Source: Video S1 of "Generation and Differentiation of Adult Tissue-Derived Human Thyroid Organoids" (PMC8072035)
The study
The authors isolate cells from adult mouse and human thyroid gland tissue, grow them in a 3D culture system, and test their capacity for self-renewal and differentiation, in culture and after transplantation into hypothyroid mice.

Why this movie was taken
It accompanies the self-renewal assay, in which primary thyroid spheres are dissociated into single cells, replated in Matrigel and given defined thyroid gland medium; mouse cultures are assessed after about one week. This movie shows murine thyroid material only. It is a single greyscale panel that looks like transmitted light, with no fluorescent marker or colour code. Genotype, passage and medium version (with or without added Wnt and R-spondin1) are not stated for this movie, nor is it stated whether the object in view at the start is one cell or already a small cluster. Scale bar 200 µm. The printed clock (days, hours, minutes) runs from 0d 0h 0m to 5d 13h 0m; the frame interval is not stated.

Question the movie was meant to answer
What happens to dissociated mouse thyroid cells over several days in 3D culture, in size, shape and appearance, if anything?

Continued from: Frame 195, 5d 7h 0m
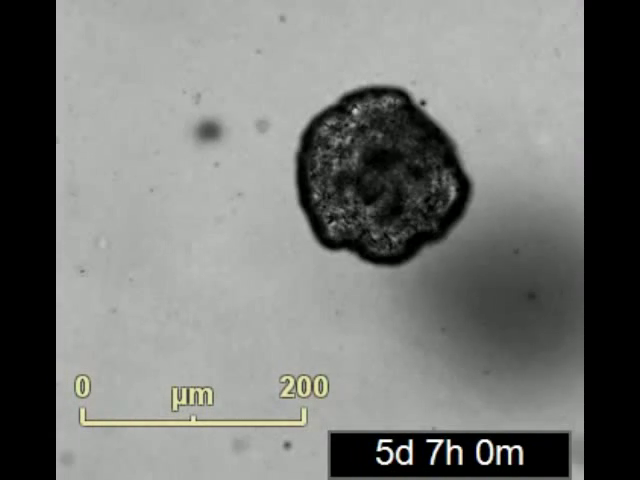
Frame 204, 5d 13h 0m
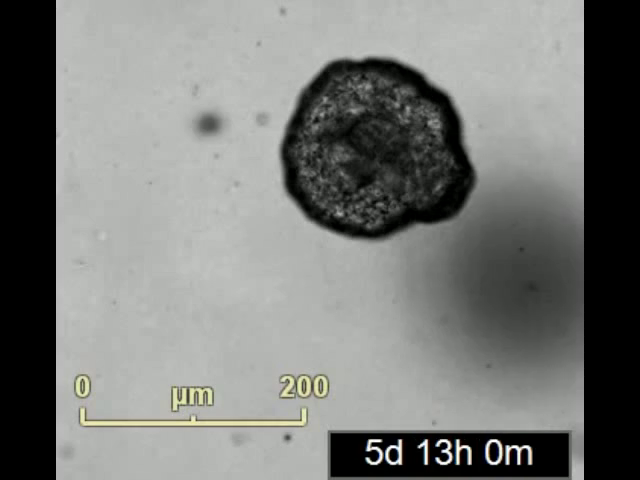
The cluster keeps growing without slowing while its mass shifts back the other way. In 6 h the body reaches about 175 by 163 µm, a gain in projected area of roughly 16%, with nothing joining it; if depth scales with width, volume would double in about 19 h. Judged against nearby specks, the recently advanced flank retreats about 17 µm, the opposite flank advances about 18 µm, covering a speck at its edge, and the flank facing the small neighbour advances about 13 µm. Growth alone cannot reverse direction like this, so the cluster probably rotated, slid or rearranged. The last blunt lobe has flattened where it stood, weakening the bud reading unless a turn has carried it; another remains beside a notch.

An indistinct, dark-bordered oval about 45 µm wide lies centrally, perhaps a fold, cell group or follicle-like unit, but no clear lumen shows.

Over 133 h, mean width rises about fourfold, implying roughly 70-fold more volume if depth scales with width, or about six doublings. This strongly favours sustained proliferation, but not clonal self-renewal, because the start was probably multicellular. The small neighbour never visibly grew.

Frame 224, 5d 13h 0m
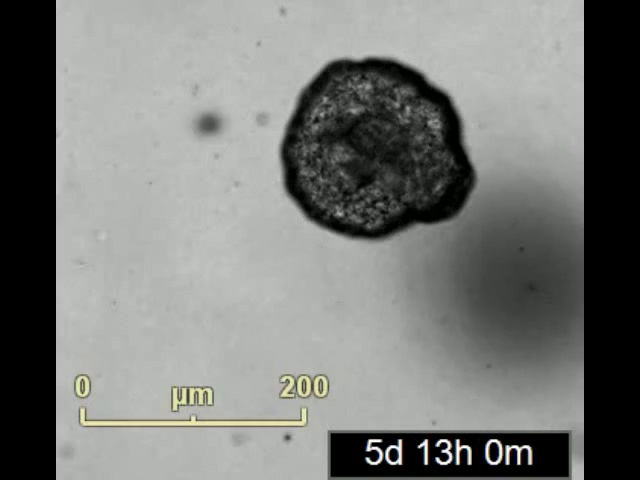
The thyroid cluster has had no time to change: the printed clock still reads 5d 13h 0m, the end of the recording, so this is the last moment held on screen and not a growth plateau. The cells keep the same outline, about 175 by 163 µm, with the same blunt lobe beside its notch and the same indistinct central oval, and the small neighbour is also unchanged.

The broad shadow beside the cluster now blocks about 70% of the light at its centre, against about a quarter at the start, and is wider. The small neighbour's blur has not changed over the same time, so a focus shift alone is an unlikely cause; the shadow is probably a second sphere that also grew. The non-growing neighbour is then not the only comparison, although the hold cannot show that body's identity or history.

The recording therefore ends with a cohesive, probably mostly solid sphere that was still enlarging at its last time step. Whether its cells are progenitors or hormone-producing thyrocytes, or have begun forming follicles, would need markers and sections.

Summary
Adult thyrocytes seldom divide in the gland. Here, Matrigel probably supplies survival and adhesion cues and the medium supplies growth signals, and isolated mouse thyroid material builds a large cohesive sphere. At 0d 0h, a compact body about 40 µm across, probably already several cells, sits alone in the gel. By 1d 16h it is a two-lobed cluster of about 66 by 72 µm. At 1d 21h the smaller lobe has given way to clear, thin-walled bulges beside one dense body, and dense area drops by about 10%; the bulges stop enlarging and are covered by about 4d 3h. The cluster reaches about 90 by 84 µm at 2d 23h, 126 by 118 µm at 4d 3h and 175 by 163 µm at 5d 13h, without visible fusion. If depth scales with width, volume rises roughly 70-fold, doubling about every 22 h, so repeated division is the best explanation, although no mitosis is resolved. Lobes come and go, adhesion keeps the cells together, and no clear lumen appears.

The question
The movie answers the question partly. It shows clearly that one body of mouse thyroid cells survives and grows about fourfold in width over 5.5 days (compare 0d 0h, 2d 23h, 4d 3h and 5d 13h), with one brief setback at 1d 21h. It changes from nearly round to two-lobed (1d 16h), then to a dense, rounded sphere with shifting blunt lobes and a darker, mottled interior. This differs from adult mouse thyroid follicular organoids grown in another medium, which are cystic with one cell layer around a lumen (PMC8713972). A small neighbour does not visibly grow, so the response is not uniform. The movie does not show that one cell founded the sphere, that its cells can self-renew through further passages, or that they differentiate. One clearly imaged sphere cannot give a frequency.

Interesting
1. Clear bulges appear within 5 h, by 1d 21h, on and beside the site of the smaller lobe, as dense area falls, then stall. They could be swollen remnants of injured lobe cells or small cysts; I lean toward remnants, though rotation could have hidden the lobe. Minute-scale imaging with a membrane reporter and a dead-cell dye would separate these, and blocking CFTR-dependent fluid secretion would test the cyst idea.

2. The sphere's flanks advance and retreat relative to nearby specks, reversing between 5d 0h and 5d 13h. Cells may rotate or rearrange collectively; I am moderately confident of movement beyond growth, but not of its kind, since the interior texture cannot be followed between time points 5-12 h apart. Tracking labelled nuclei in 3D, with and without myosin or integrin inhibition, would test it.

3. Growth is unequal. The small neighbour stays the same size and equally blurred, while a diffuse shadow darkens and widens through the movie, probably a second growing sphere. Cells may differ in proliferative capacity, or the neighbour may be dead or debris; defocus keeps confidence low. Imaging through depth from verified single cells, with viability and EdU labelling, would test this.

